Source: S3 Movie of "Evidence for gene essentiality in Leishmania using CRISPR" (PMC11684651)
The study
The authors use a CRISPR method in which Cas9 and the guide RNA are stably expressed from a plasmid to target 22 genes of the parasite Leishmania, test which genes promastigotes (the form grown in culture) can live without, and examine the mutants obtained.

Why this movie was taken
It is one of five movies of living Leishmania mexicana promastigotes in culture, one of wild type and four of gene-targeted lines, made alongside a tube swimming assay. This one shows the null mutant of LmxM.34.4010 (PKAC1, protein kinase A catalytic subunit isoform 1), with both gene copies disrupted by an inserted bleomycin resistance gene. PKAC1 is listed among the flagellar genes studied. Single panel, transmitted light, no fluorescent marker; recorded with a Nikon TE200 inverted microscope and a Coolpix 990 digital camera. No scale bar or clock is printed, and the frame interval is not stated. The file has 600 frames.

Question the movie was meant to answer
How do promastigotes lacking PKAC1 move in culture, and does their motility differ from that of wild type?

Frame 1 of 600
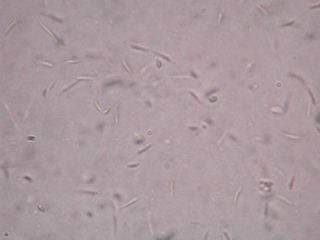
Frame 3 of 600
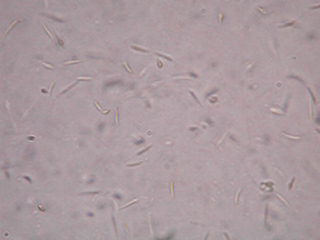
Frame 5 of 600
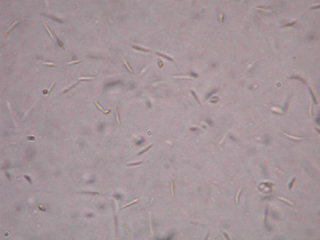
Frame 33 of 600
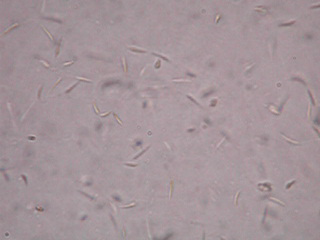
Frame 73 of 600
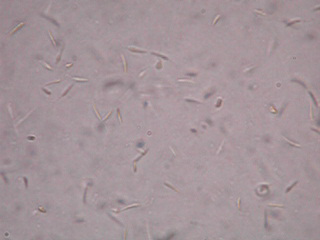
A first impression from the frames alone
PKAC1-null cells turn less than another immotile line. Earlier measurements gave about 6 degrees of in-plane turning per 30 frames here against about 24 in CMF6-null cells, although neither gains a body length. Inference: there may be two kinds of immotility, a quiet flagellum without PKAC1 and an active but uncoordinated one without CMF6. The comparison assumes equal frame intervals and rests on few CMF6-null cells.

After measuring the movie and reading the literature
PKAC1-null parasites turn less than CMF6-null ones
In one movie of each, Leishmania lacking the kinase PKAC1 mostly keep their pose, while roughly a third to a half of those lacking the flagellar protein CMF6 turn strongly almost in place; the source paper already says this in words.

Two Leishmania mutants that fail to swim forward fail differently, at least in the one movie available of each. Cells lacking PKAC1 mostly keep their pose. A part of the cells lacking CMF6 swing round, tip end-on and turn strongly while hardly travelling.

First, what is missing: no add-back, second clone, fixed cells in the movies, timestamps or view of the flagellum. Gene cause and mechanism are therefore untested.

The contrast itself is there. About 15 of 42 CMF6-null track fragments turned 90 degrees or more, against 3 of 161 PKAC1-null fragments; fragments can repeat a cell. Strict tracking gives 7.9 against 15.2 degrees per 30 frames with equal displacement, but its intervals overlap. A tracker that keeps fast turners gives 9.6 against 30.0. Without tracking, the image around each cell still matches itself after 30 frames at 0.81 for PKAC1-null, 0.34 for CMF6-null and 0.27-0.40 for the three swimming lines. Viewing agrees.

Some measurements went the other way. Mean signed turning is equal in strict tracks, so steady circling is not typical. The medium tracker loses significance at 60 frames. The calmodulin line overlaps PKAC1-null in turning. Whole-frame correlation reverses the order, because fixed dirt dominates the sparse CMF6 field.

Unequal frame intervals are unlikely: they would have to differ about fourfold by strict angles or more than sevenfold by patches, in files of equal size and frame count from one camera model. A session effect is harder to exclude, since S2 is visibly a different field.

The reading of two kinds of immotility is partly right. CMF6-null cells are not immotile, and most fragments do not spin. A quiet PKAC1-null flagellum is not shown: measured turning is about two to five times the passive estimate, depending on assumed length, and a few cells cross the swimming tube when no fixed cell does.

The paper already says that near half of CMF6 nulls 'kept turning around in circles' while PKAC1-deficient cells were 'largely motionless or wiggled in a slow speed', citing these movies. A screen had separated paralysed from uncoordinated mutants, and PKA had been tied by inhibitors to the turning beat. What is left as new is a number and a bound on timing. I score it low.

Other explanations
(a) Session, clone, culture age, density or sticking: S2 is sparser and greyer and lacks the out-of-focus smudge seen in the other four movies; one movie per line. Not excluded, about 25%. The tube assay and the preprint as summarised by a referee support a PKAC1 motility defect, but neither tests turning.
(b) Unequal frame intervals: needs about fourfold (strict angles) to more than sevenfold (patches); same camera model, frame size and frame count. Unlikely (3%).
(c) Tracking bias, crowding or image quality: patch test needs no linking, and the pipeline registers change in S1, S4 and S5; losing fast turners biases against the effect. S2 has lower 1-frame match, part of which could be image quality (5%).
(d) All CMF6 turning is Brownian: rejected for the extreme fragments (629 deg in 64 frames); not rejected for the quiet part of the line.

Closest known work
Nearest opened paper: PMC11684651 (source): same contrast, same movies, in words; left as new are only the measured turning and the frame-interval bound.
PMC6615630 (opened): L. mexicana screen separating paralysed from slow uncoordinated swimmers, with fixed cells as immotile control; same classes, but loss of the target gene was not confirmed there for PKAC1 or CMF6.
PMC12233823 (opened): twitching, uncoordinated and paralysed mutants distinguished; returned passages do not concern PKAC1 or CMF6.
PMC5110981 (opened): in demembranated L. donovani, cAMP through PKA gives a ciliary beat that turns cells in place, about 30 deg per beat; inhibitors, not a null, and inhibitors alone did not change the beat proportions.
PMC11006142 (opened): PKAR1 seems to tether PKAC1/2 to the flagellum; no rotation.
Fochler et al. 2023, bioRxiv 10.1101/2023.11.08.566240: not opened, not found in the search; known only by title and the referee's summary.

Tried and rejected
Repeated-frame pattern as a time base: no exact repeats, no odd-even alternation. Whole-frame correlation: opposite order (0.77 and 0.86 at 30 frames), dominated by fixed dirt in a sparse field, replaced by cell-centred patches. Strict long-lag comparison: 12 and 3 CMF6 tracks at 60 and 120 frames. Five-setting sweep stopped on the time limit after one setting. Passive-rotation claim for PKAC1 narrowed, since a longer rod gives 1.8-3.2 deg. A check gave no output, rerun as a check.

